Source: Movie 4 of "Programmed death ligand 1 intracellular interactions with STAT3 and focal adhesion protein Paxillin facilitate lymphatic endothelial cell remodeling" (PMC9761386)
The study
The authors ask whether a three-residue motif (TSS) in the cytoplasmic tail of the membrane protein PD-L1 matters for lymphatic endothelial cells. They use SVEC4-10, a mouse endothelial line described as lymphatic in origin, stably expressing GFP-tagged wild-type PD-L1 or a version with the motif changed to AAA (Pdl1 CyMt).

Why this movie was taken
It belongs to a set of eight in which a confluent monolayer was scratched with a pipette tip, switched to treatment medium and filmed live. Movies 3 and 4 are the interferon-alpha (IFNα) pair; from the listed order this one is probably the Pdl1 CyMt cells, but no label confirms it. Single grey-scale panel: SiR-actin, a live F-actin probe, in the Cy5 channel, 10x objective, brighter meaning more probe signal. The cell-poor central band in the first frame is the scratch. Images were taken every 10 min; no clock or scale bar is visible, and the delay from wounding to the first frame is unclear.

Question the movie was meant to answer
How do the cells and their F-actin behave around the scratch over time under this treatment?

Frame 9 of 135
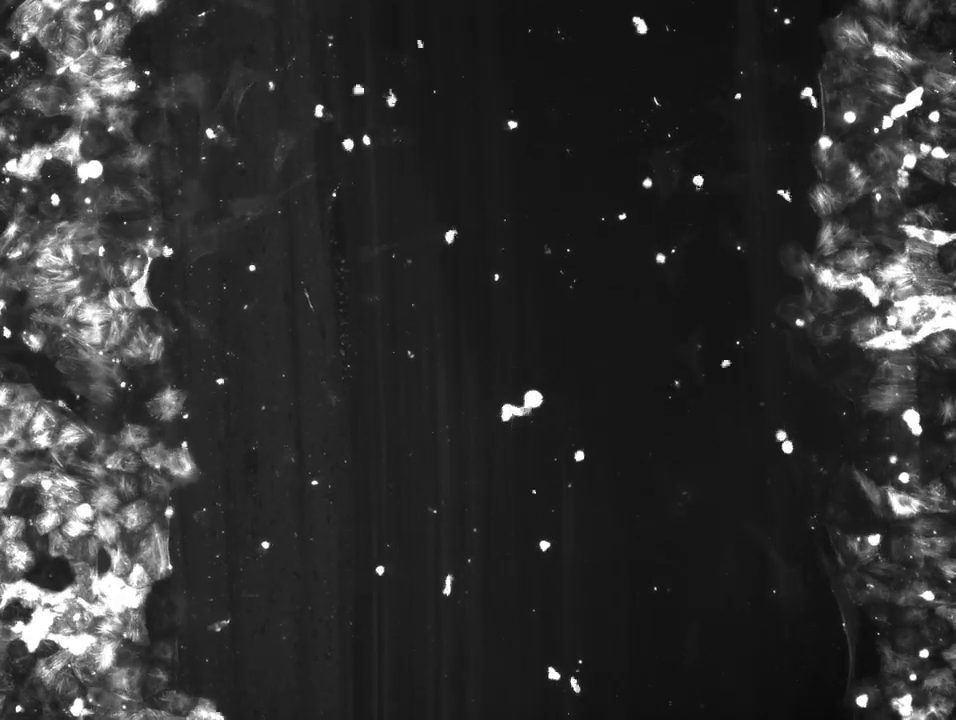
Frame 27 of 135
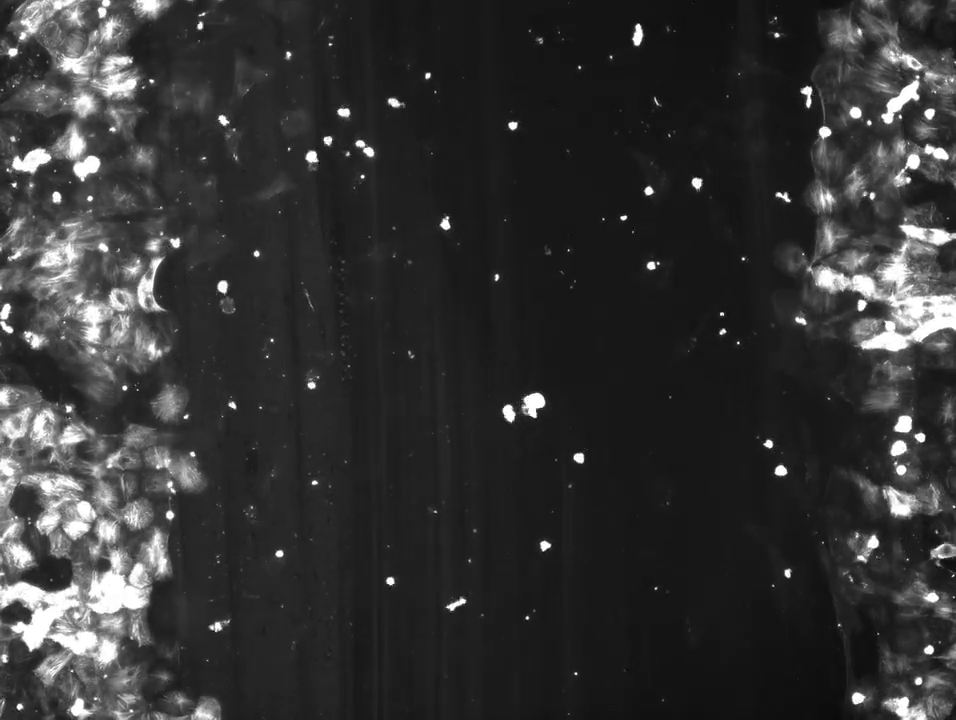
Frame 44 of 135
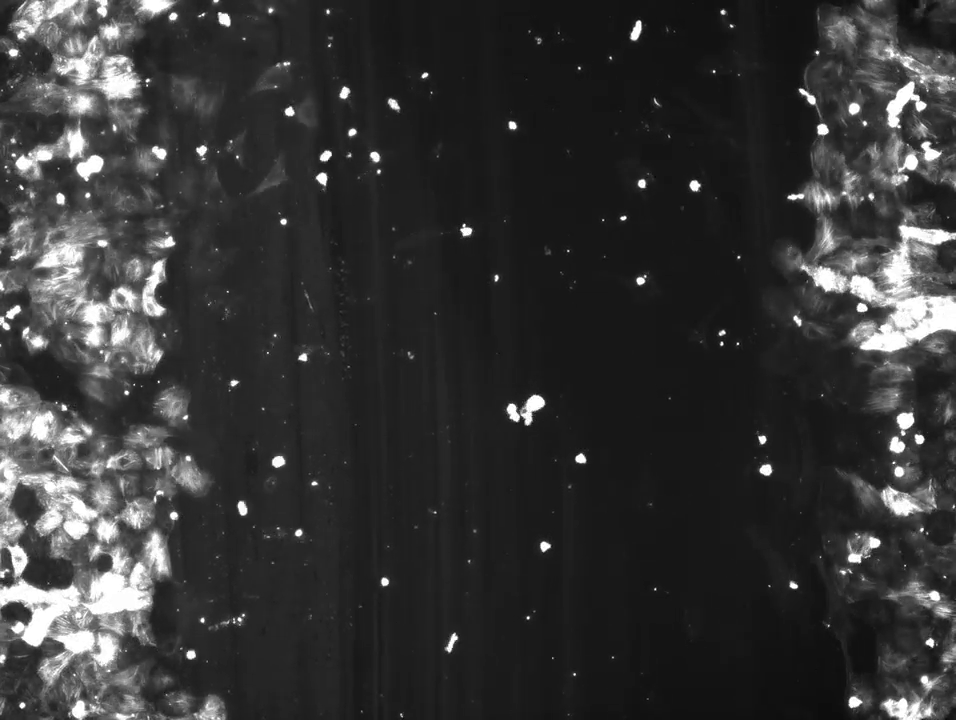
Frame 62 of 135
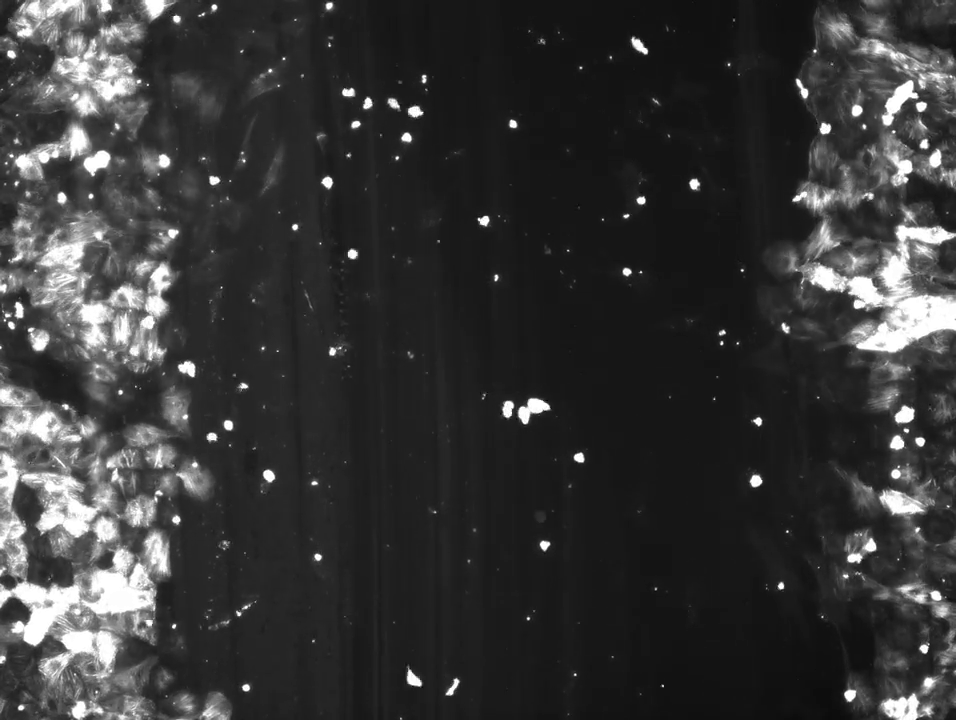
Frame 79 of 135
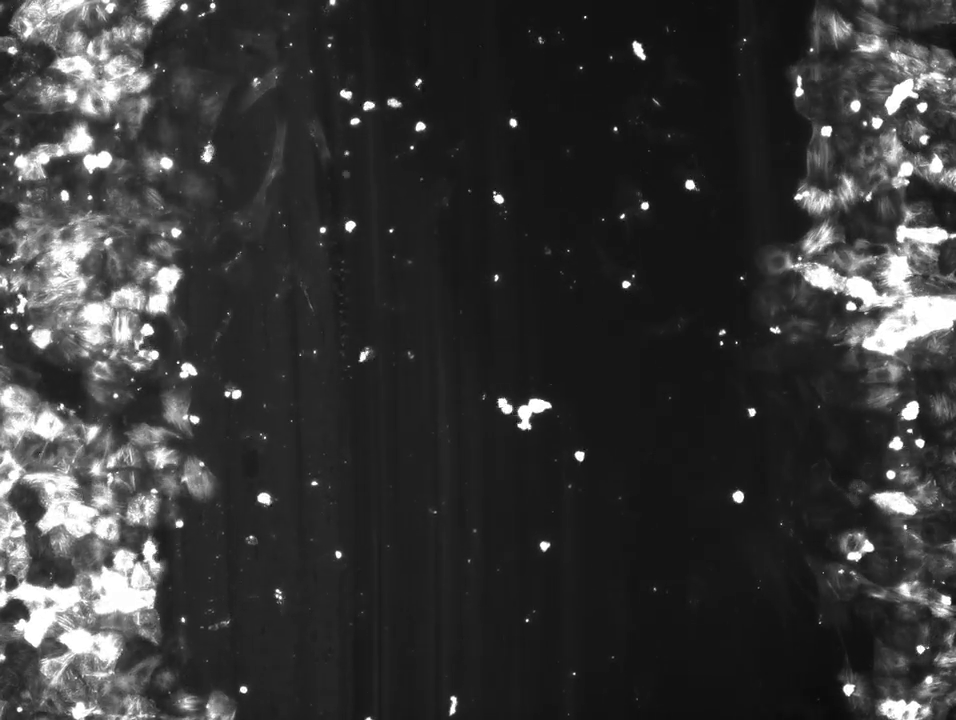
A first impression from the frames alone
A compact labelled body travels steadily into the wound while the front behind it stays put. Frames: one compact body starts close to the opposite front and moves in small, same-direction steps toward the middle of the gap. It moves fastest around frames 69-100. By the end it has crossed very roughly a sixth of the gap (judged by eye on the contact sheets), much farther than the main fronts moved. Another compact body nearer the gap centre hardly moves and shifts slightly the other way, so stage drift or bulk flow does not explain it easily. The notes treated such bodies as debris moved in jumps; this one moves smoothly. Inference: it may be a rounded cell that migrates, or cargo on top of an attached cell too poor in probe to see. In the second case, F-actin signal alone would underestimate closure.

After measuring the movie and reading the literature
Bright speck rides a dim crawling cell
One bright round body that crosses part of a scratch wound appears to be carried by a crawling cell so faintly stained that it is nearly invisible at normal display brightness.

The decisive test, a second channel showing an attached cell under the body, cannot be run: only SiR-actin was supplied. A group test for carriers was not decisive. The claim is therefore limited to one body, one of nine clear movers in this movie.

The observation itself holds. From about frame 20 a bright round body leaves the right-hand front and travels some 130 pixels, 100-120 of them into the gap, roughly a sixth of its width, fastest in frames 72-102. Its path is persistent (MSD exponent 1.8). Specks stuck mid-gap move only 1-4 pixels in the whole movie.

Flow does not explain it. The body first lies beside a smaller one; the two part, one down-left and one up-left, and end 172 pixels apart with almost unrelated steps. Of bodies starting well inside the gap, 11 moved more than 20 pixels toward the centre and none away; in five other movies the count was 41 against 3.

For this body a carrier can be seen. At raised gain a faint fan lies ahead of it at frame 88, then a spindle with a process on each side, which turns and moves with it to about frame 126. Some moving saturated bodies stay round, as in Movie 1, so glare alone does not make a spindle.

The numbers are weaker than the pictures. Dim area in a ring is 98 pixels against 0-31 off-track, but two static bodies near streaks or a cell scored 125-270, and the neighbour is within its own controls. An automatic score beats all four off-track controls in 5 of 9 movers here, narrowly for this body (228 against 206), and in 9 of 23 elsewhere; chance is about one in five and moving glare inflates it. By eye one further mover here shows clear processes and the neighbour less clear ones; six do not.

The carried-body reading is thus likely, not proven. That the passenger is dead-cell debris, that the carrier is a SVEC cell, and why it is dim are untested; a live cell with a bright condensed centre remains possible. The front also advanced about 40 pixels in matching rows.

The paper reports individual mutant cells ahead of the edge (Supplemental Fig. 3D,E legend) and measures closure by IncuCyte, so its curves are not threatened. The nearest work opened reports pioneering cells, and debris confusing edge detection. What is new is one example of a body on a nearly invisible cell: a modest caution, not tied to genotype or treatment.

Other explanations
1) A single live cell with a condensed, very bright rounded centre and dim processes (about 15%): cannot be separated from cargo without a second channel. The stable round shape fits either.
2) Rounded cell migrating with no attached lamella (about 3%): the fan and spindle beyond the body argue against it.
3) Free debris moved by convection or stage drift (about 2%): against it are static specks, diverging neighbours and motion toward the centre from both sides.
4) Glare, compression or display scaling making the dim shape (about 3%): compression blocks do crop the faint signal, but the shape elongates, turns and moves.
5) Identity swap (about 2%): possible before frame 20, not likely after.
A Pdl1 CyMt- or IFNα-specific behaviour is a separate claim and not supported: bodies also move centre-ward in Movies 1, 2, 3, 6 and 8.

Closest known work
Nearest opened: PMC7991799 (passages opened): scratch assays at 10 min sampling; floating debris and crawling cells upset edge detection, and pioneering cells detach from the monolayer after about 12 h. Left as new: a bright body riding a nearly invisible crawling cell, one example.
PMC9761386 (source, opened): individual cells ahead of the edge reported and counted; a body carried by a dim cell is not mentioned in the passages read.
PMC8745078 (passages opened): endothelial cells in a wound move fastest and most persistently toward the gap, matching the centre-ward bias; no cargo in the passages read.
PMC2195451 (abstract only): modified phagokinetic track assay; its relevance to particle pick-up is from general knowledge.
PMC9127206 (abstract opening only): endothelial cells as macrophage-like; a lead for engulfment only.
PMC4208362 (abstract opening only): limits of leading-edge data in scratch assays; not actin-dim cells.

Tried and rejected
Phase-correlation drift of each edge (small); jitter correction with ten static specks. Temporal-percentile halo average: skirt around both moving bodies, but static bodies are subtracted by that method. Spatial-background version: sector anisotropy confounded by scratch streaks (static bodies 3.5-4.6, moving 2.0-2.6), dropped. Ring measure: not specific near streaks; no support for track 73. Group carrier score: 5 of 9 main and 9 of 23 elsewhere beat all four controls; narrow for the key body and inflated by glare, so not used as proof. Three of 26 movers elsewhere could not be scored (image edge). Counting toward against away is limited to bodies within the initial gap. No genotype or treatment comparison: one movie per condition and different gap widths.

